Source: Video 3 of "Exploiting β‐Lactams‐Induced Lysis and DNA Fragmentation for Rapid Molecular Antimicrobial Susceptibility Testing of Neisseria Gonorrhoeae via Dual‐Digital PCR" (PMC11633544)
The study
The authors expose N. gonorrhoeae strains to β-lactams (penicillin, ceftriaxone), follow the bacteria by live imaging, flow cytometry and digital PCR, and use what they learn to design a rapid antimicrobial susceptibility test.

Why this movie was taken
It shows cells with no drug, as background for judging the treated samples. Strain ATCC 43069 (penicillin-susceptible), untreated, in GW medium, held under a 1% agarose pad on a glass coverslip in a sealed chamber. Single panel, transmitted light (DIC objective, 63×/1.4 oil, 1.5× zoom, contrast enhanced), greyscale; no fluorescent marker. The methods give one image every 5 min; total duration and scale are not stated for this movie, and no clock or scale bar is visible in the two frames seen. Movies were stabilised for drift where necessary. A yellow arrow, if it appears, was added by the authors to mark a cell of interest. The identification rests on the file's caption; the frames seen carry no strain or treatment label.

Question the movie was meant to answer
What do individual untreated cells do over time in this medium?

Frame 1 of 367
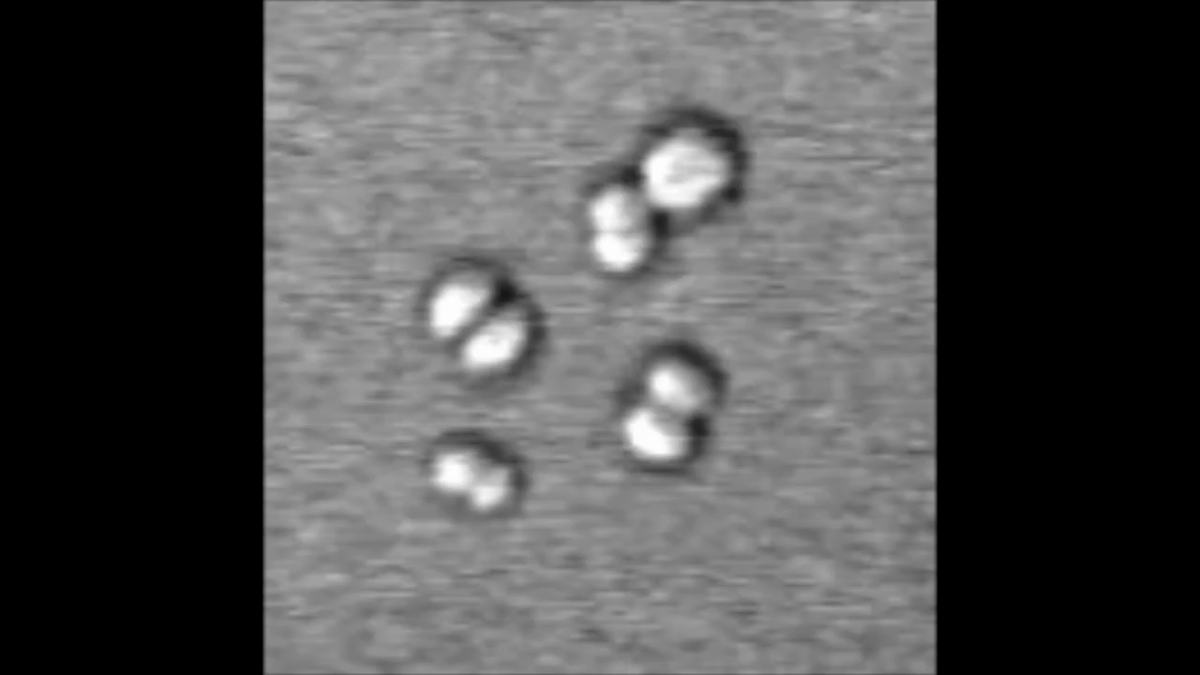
These are gonococci, Gram-negative cocci that normally live as pairs because the two daughters stay joined for a while after a septum forms between them. Each cell is held in shape by a thin peptidoglycan wall under an outer membrane. From other work, FtsZ places the division site at midcell, penicillin-binding proteins (notably PBP2) crosslink the new septal wall, and lytic enzymes cut it so that the daughters can part; successive division planes tend to be perpendicular. β-lactams block that crosslinking while cutting can continue, so cells may swell or lyse. Gonococci also autolyse readily without drug, which is why this untreated baseline matters: it shows how much growth, division, swelling or death occurs in this medium under agarose alone.

The cells now appear to be at different stages of the cycle. Four are pairs: one is split by a deep, straight cleft with flattened facing sides, suggesting a nearly complete septum, while the smaller pairs have a narrower waist. A fifth, larger cell touching one pair shows no clear constriction. It may be growing before its next septum, lying with its division plane out of view, or already swollen. The cells' strong refractive contrast suggests dense, intact contents, but one frame cannot show whether they are growing.

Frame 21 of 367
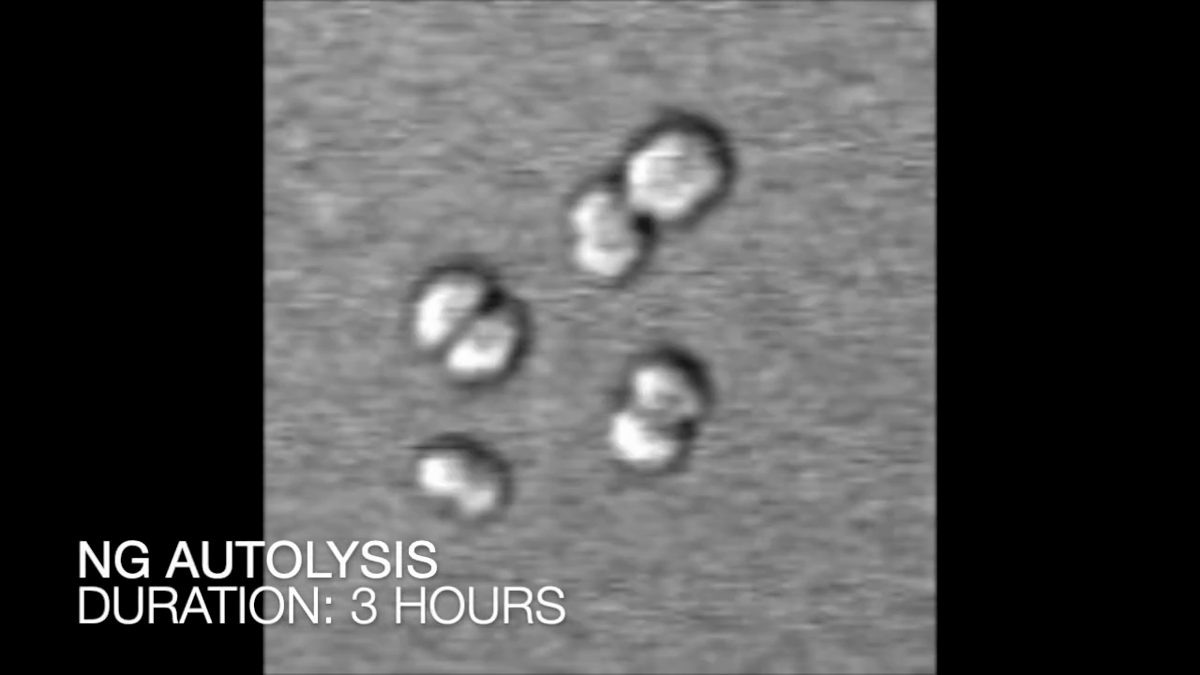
The gonococci stay intact over this interval: no pair separates, and no cell collapses or loses its contents. The deeply cleft pair keeps its straight division furrow, so its daughters are still joined, and the large cell still shows no clear constriction. The waists of the smaller pairs look softer and the cell interiors more mottled. Because most of the cells change texture together, a slight focus shift is likelier than septa being undone or cytoplasm thinning; any small gain in size cannot be separated from that.

The authors' title now gives 3 hours and calls the movie autolysis, which is their label and not yet something the cells show. Each exposure is held for ten frames and the first one is shown twice, so only one new exposure, about 5 minutes, separates this view from the start. Gonococci in rich liquid culture double in roughly 45 to 60 minutes (PMC11813099), so little visible growth would be expected. Their walls are evidently still holding turgor, but whether wall synthesis is keeping pace with the lytic enzymes cannot be judged yet.

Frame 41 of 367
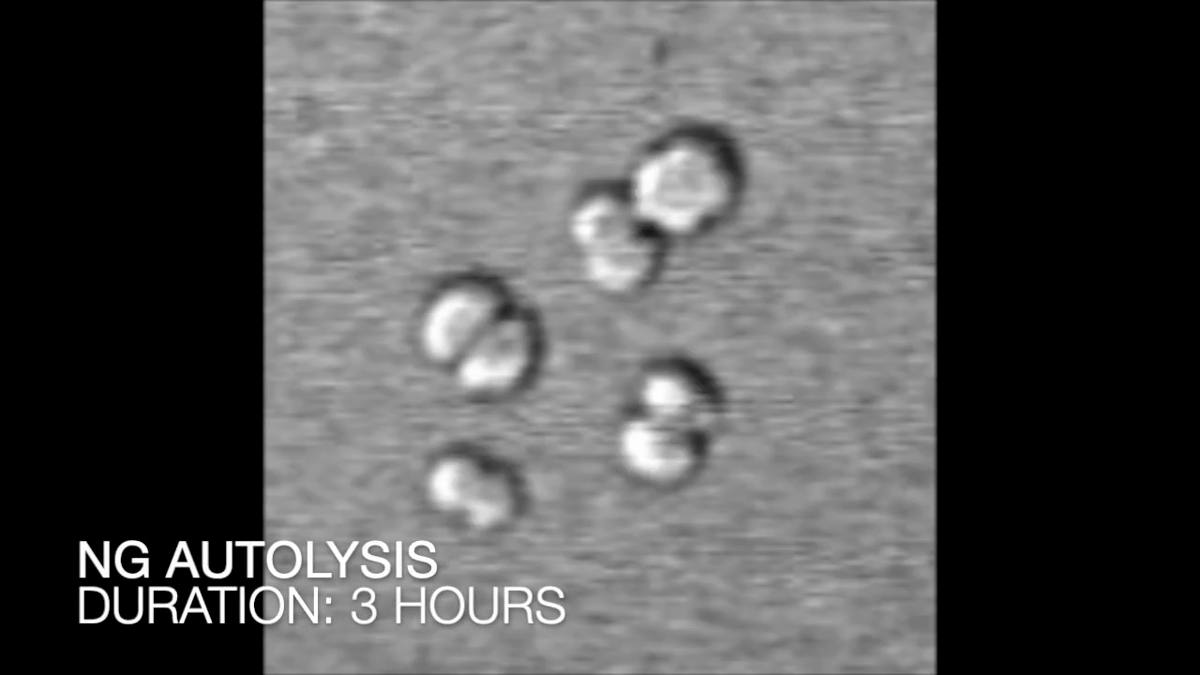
The gonococci still hold their contents; what changes is how evenly the cytoplasm seems to be spread. In the right-hand pair's upper daughter the dense interior draws into a compact, rounded spot on one side while the opposite flank greys, and this holds for two exposures. The spot itself gets denser, not paler, as the flank fades, which is not what a leaking envelope would do. The daughter tilting within the pair, or its contents lying to one side of a closed envelope, would fit better. Its sister stays dense, although a grey streak crosses its far side too.

Focus also contributes, because the interiors of the pair beside the large cell, the cleft pair and the lower pair all grey in the same interval. The deep cleft remains, no pair has parted and the large cell is still unconstricted. Over these roughly 10 minutes neither autolytic damage nor growth can be established for any single cell.

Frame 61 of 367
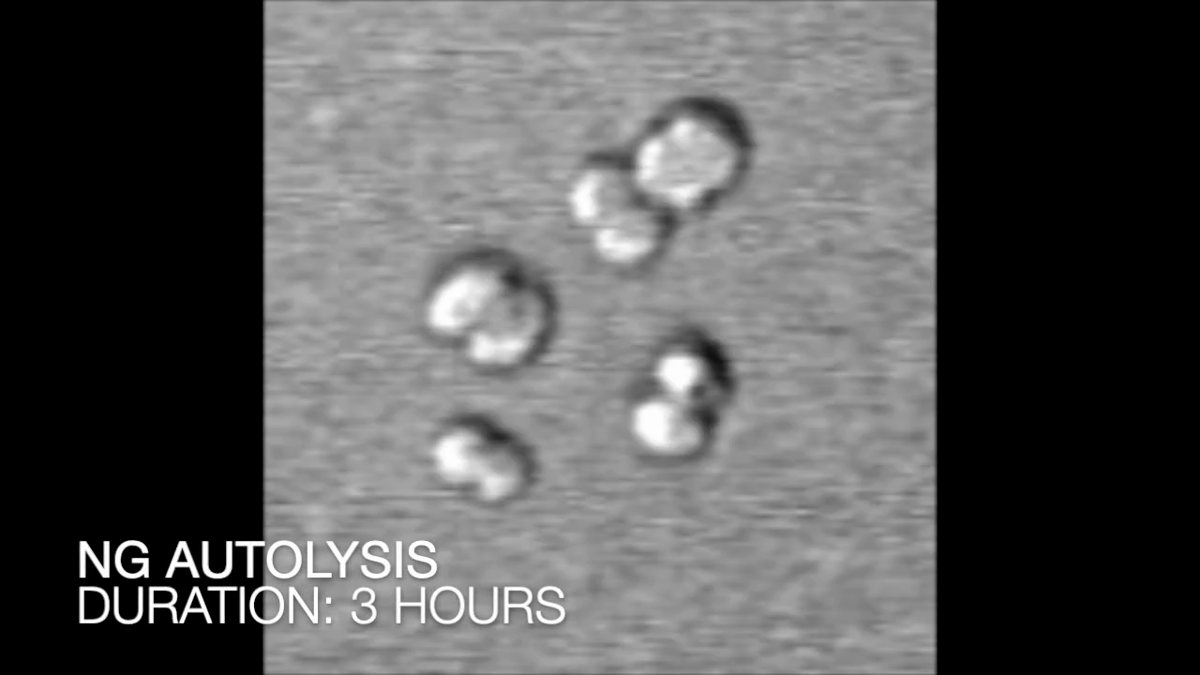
The right-hand pair's upper daughter keeps its cytoplasm: its contents remain a compact, highly refractive spot, and the flank that had faded is bounded by a distinct edge. A tilted cell, or cytoplasm held unevenly inside a closed envelope, fits this. Its sister remains dense.

The deeply cleft pair now shows an asymmetry. One daughter stays dense while the other has a flatter interior, with strong contrast left mainly along its outer margin, and the straight furrow has blurred. The septum has probably not been undone. The pair may have tilted, the flatter daughter's cytoplasm may be thinning, or that daughter may be broadening before its own next septum; the large cell and its neighbour also look flatter inside, so focus may contribute. The pair's outline is now about a tenth or more larger than at the start, and has been over the last few exposures, which suggests wall growth despite the paler interior. About 25 minutes in, no pair has separated.

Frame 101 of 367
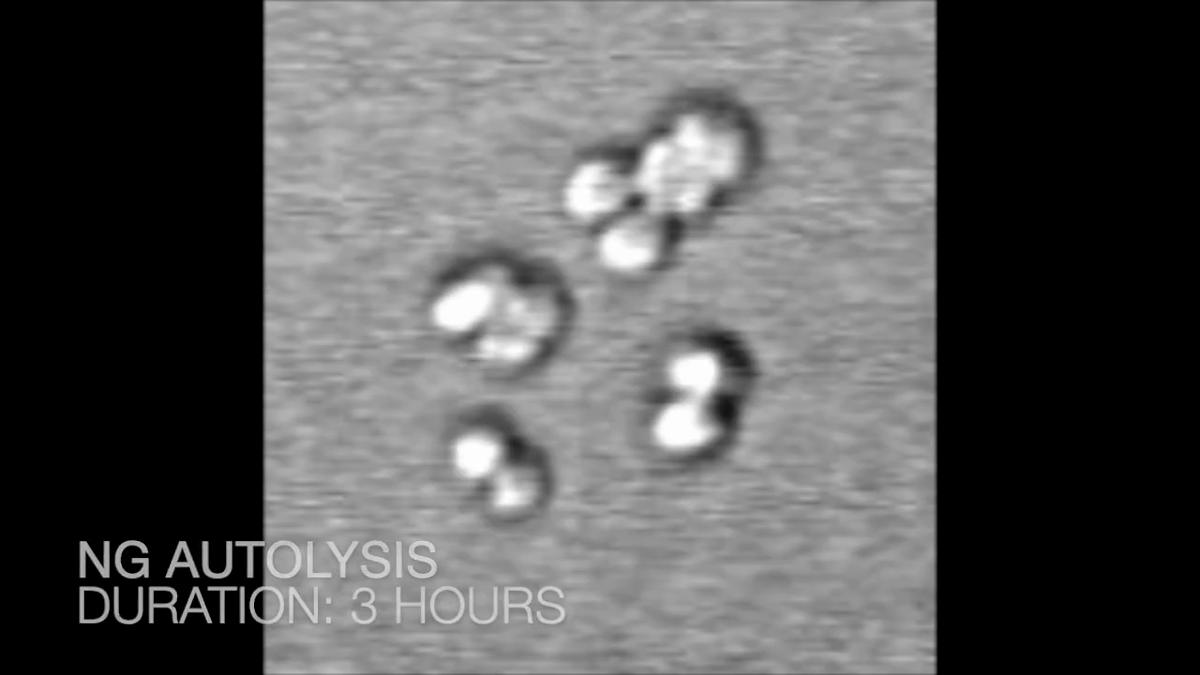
Two pairs are loosening at their division planes. The daughters beside the large cell move from broad contact to distinct rounded bodies with a gap between them, opening mostly in the second half of the interval. The lower pair's waist deepens and its second daughter swings by about 20 degrees, though the centres hardly move apart. Both fit lytic enzymes splitting the septal wall, so that each new pole rounds up on a narrowing hinge. That is part of normal division as well as autolysis, so it is not yet evidence of damage.

The cells also appear to be growing. The large cell has lengthened along one axis by about a third since the start without widening, and it is now lobed and mottled, as expected before septation, although uneven contents could look similar. In the cleft pair one daughter is compact and dense while its sister is broad and breaking up into granular patches. Patchy cytoplasm under envelope stress is possible, but the pair's outline keeps increasing, which favours growth toward a second, perpendicular division. No cell has visibly lysed.

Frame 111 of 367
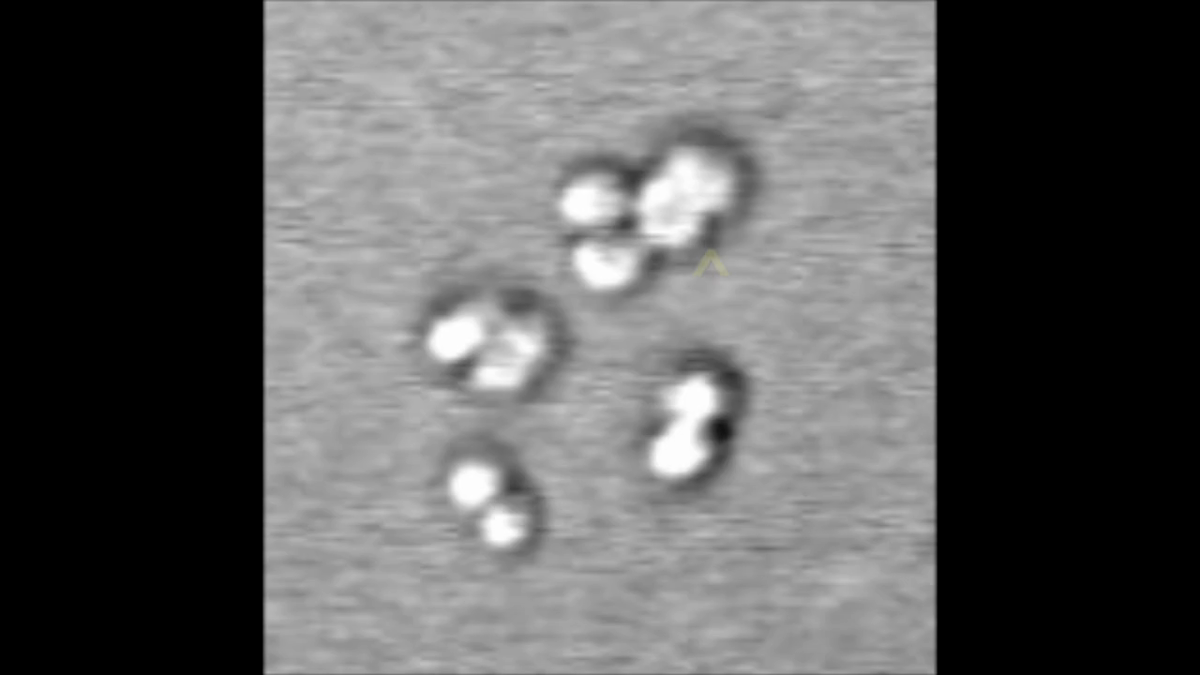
The gonococci keep their envelopes closed, while contents and junctions are rearranging in a single 5-minute step. The lower pair's second daughter regains a compact, dense body, with a clearer cleft between it and its sister. The centre spacing hardly changes, though; the pair mainly pivots. The pair beside the large cell does the same, its lower daughter swinging out from under that cell. Loosening of the septal wall could leave daughters hinged on a narrow remnant. Focus has shifted as well, since dark edges shrink and bright bodies enlarge across the field; the shared displacement of all the cells is drift, not motility.

The large cell now looks more two-lobed, which modestly favours septation, but its interior remains uneven and no septum is clear. In the cleft pair, the broad daughter's scattered granules resolve into fewer, denser patches, which could be the beginnings of two new cell bodies as easily as cytoplasm clumping under stress. The authors' arrow is beginning to appear beside the large cell, probably marking it for attention, but that cell has not lost its contents: no lysis is visible yet.

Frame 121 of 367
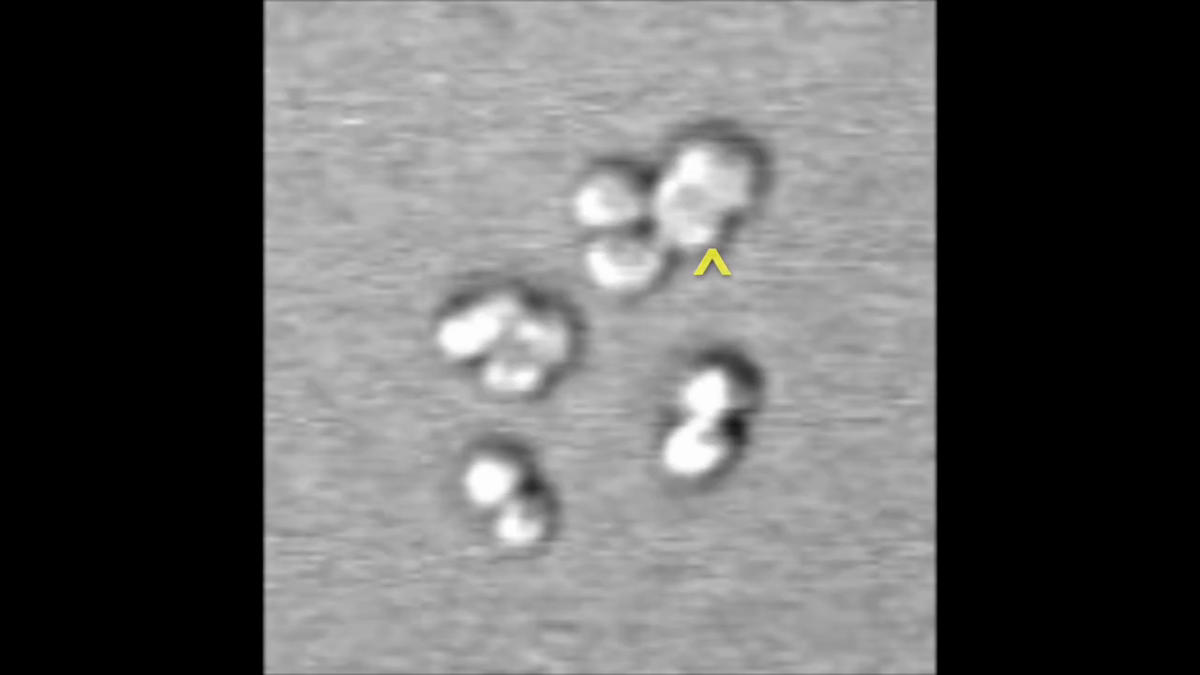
The arrowed large cell is probably losing or redistributing its cytoplasm while its envelope still holds: its two bright lobes fade into one broad, greyish body, with refractive patches left mainly near the margin and its outline intact. The lobes did not resolve into daughters, so my reading of early septation is weaker. Partial leakage, or thinning of the cytoplasm as the wall loosens, would fit, perhaps because wall-cutting enzymes are outpacing repair, but no rupture or collapse is visible.

The adjoining pair dims inside even more than the arrowed cell, as does the lower pair's second daughter. Focus or tilt may therefore contribute, although the right-hand pair stays dense and its cleft looks sharper, which argues against uniform blurring. In the cleft pair, dense bodies now sit around a paler centre, as a perpendicular division of both daughters would begin to produce.

The change comes in one 5-minute step, about 55 minutes into the recording.

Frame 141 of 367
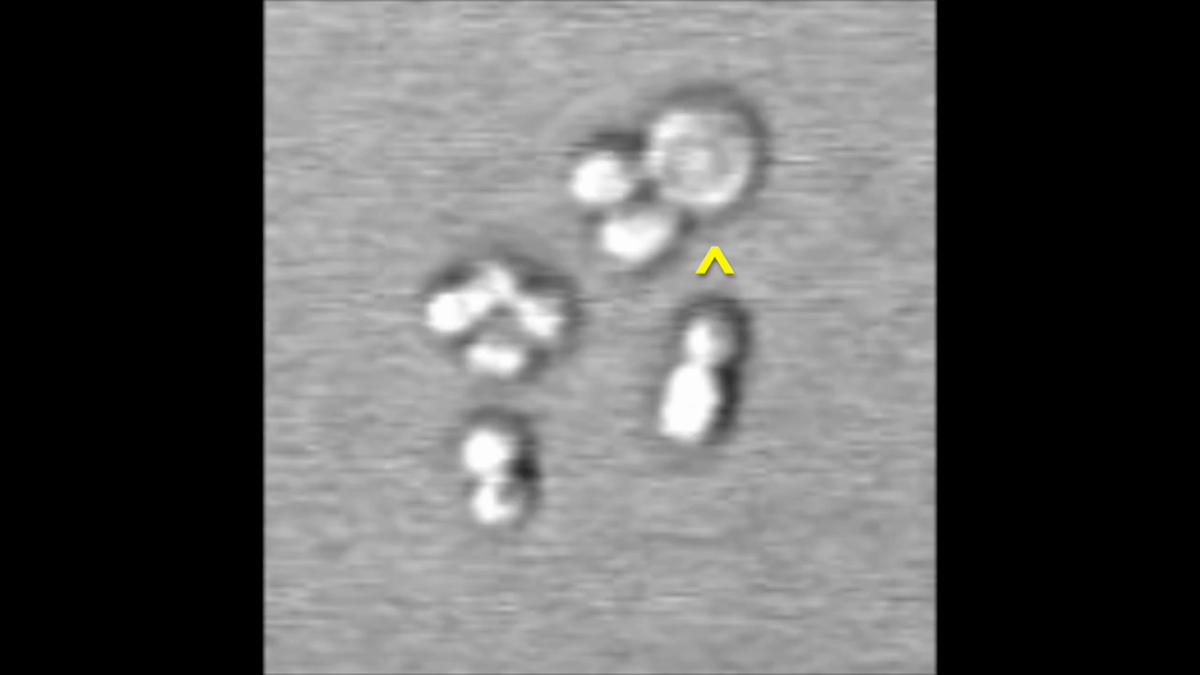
The arrowed gonococcus has probably lost the local wall stiffness that gave it shape and rounded up like a spheroplast: its lobes smooth out in one step into a round, low-relief body with a thin, continuous rim, and it stays that way. Its short axis widens by roughly a third while its long axis shortens slightly, so rounding accounts for most of the change and any gain in volume is modest. Turgor rounds a cell whose peptidoglycan is loosened, and diluted or partly lost cytoplasm would lower its contrast, so wall cutting outpacing repair fits without any drug. The early-septation reading is now unlikely. A small dense spot later appears near its centre, perhaps condensed contents. The envelope has not collapsed, so lysis is not complete.

The adjoining pair's lower daughter fades to a rim and then looks dense again, which argues for tilt or focus rather than leakage; the right-hand pair's lower daughter also regains a full, now elongated, body. The cleft pair has become four dense bodies around a pale centre, the tetrad expected when both daughters divide perpendicular to their first septum. The lower pair swings end-to-end on its hinge.

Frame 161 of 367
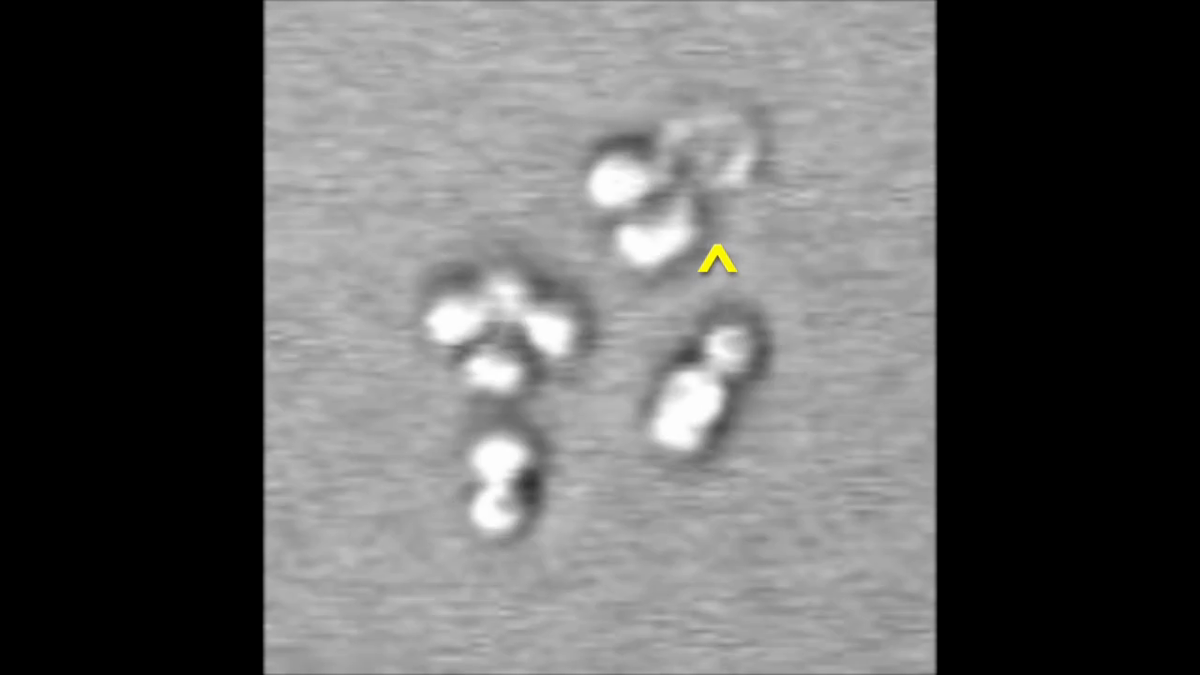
The arrowed gonococcus lyses: its envelope has most likely been breached, letting the cytoplasm escape. The sphere still had a continuous rim and mottled contents midway through the interval, then became a faint, incomplete outline in a single step, about 75 minutes into the recording and some 15 minutes after it rounded up. This abrupt loss, with neighbours still dense, supports the earlier rounding as wall weakening and argues against tilt or focus. Without drug, autolytic wall cutting is the likely cause, although no enzyme is visible. In other work, gonococcal autolysis starts with peptidoglycan remodelling and ends when the outer membrane breaks, leaving ghost cells (PMC11798529).

The adjoining pair shifts slightly into the space the cell gave up, and neither daughter lyses, so contact with a lysing cell does not immediately bring down its neighbours. The right-hand pair pivots at its junction, and its elongated lower daughter gains a notch that could be early septation. The tetrad's four bodies round up further around their pale centre, so that group is still dividing while a cell nearby dies.

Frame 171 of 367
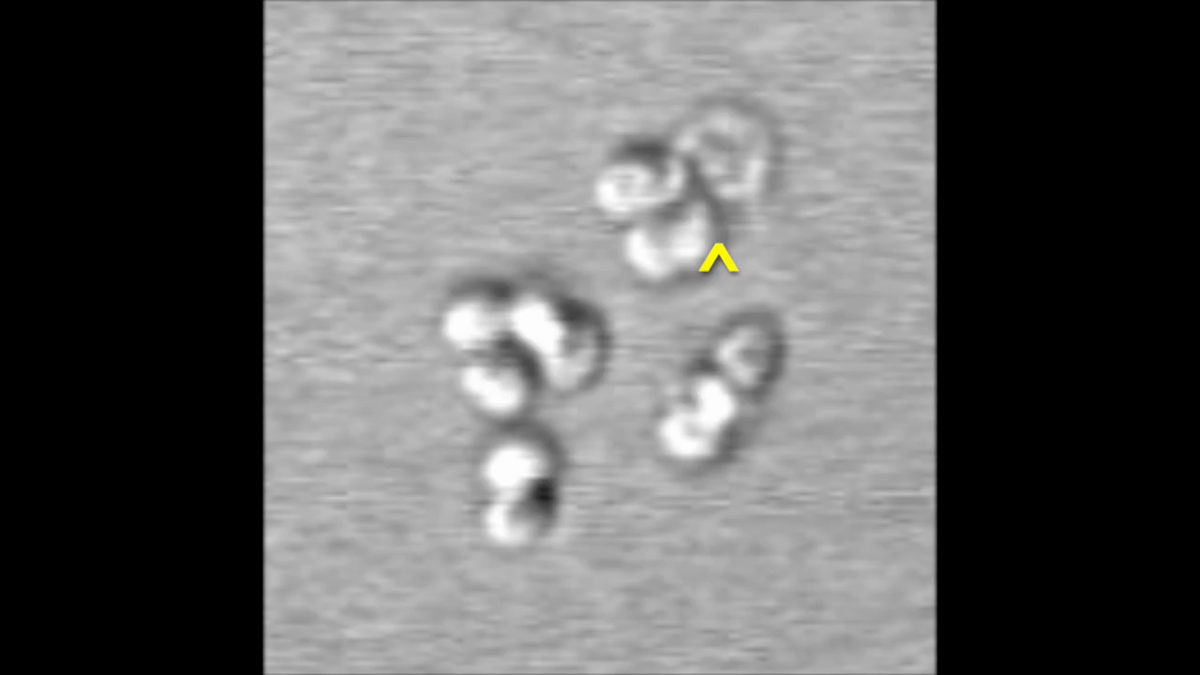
The arrowed gonococcus now looks like an emptied sac rather than a shattered one: a thin, nearly continuous rim again encloses a pale, mottled interior, somewhat smaller than the sphere was. Content loss remains likely, but much of the envelope is still there. Focus probably hid part of the rim last time; an outer membrane or weakened wall can outlast cytoplasmic leakage.

Two other cells look broader and greyer: the right-hand pair's upper daughter, and one member of the tetrad beside its dense neighbours. Either could be loosening its wall. However, rims sharpen across the field in this single step, and the tetrad as a whole has reshuffled, so that its pale member more probably lies tilted or at a different depth. The upper daughter may simply be broadening before it divides.

The right-hand pair's lower daughter is more clearly two-lobed, strengthening early septation. Unequal densities within the tetrad fit separate compartments. The lower pair stays dense.

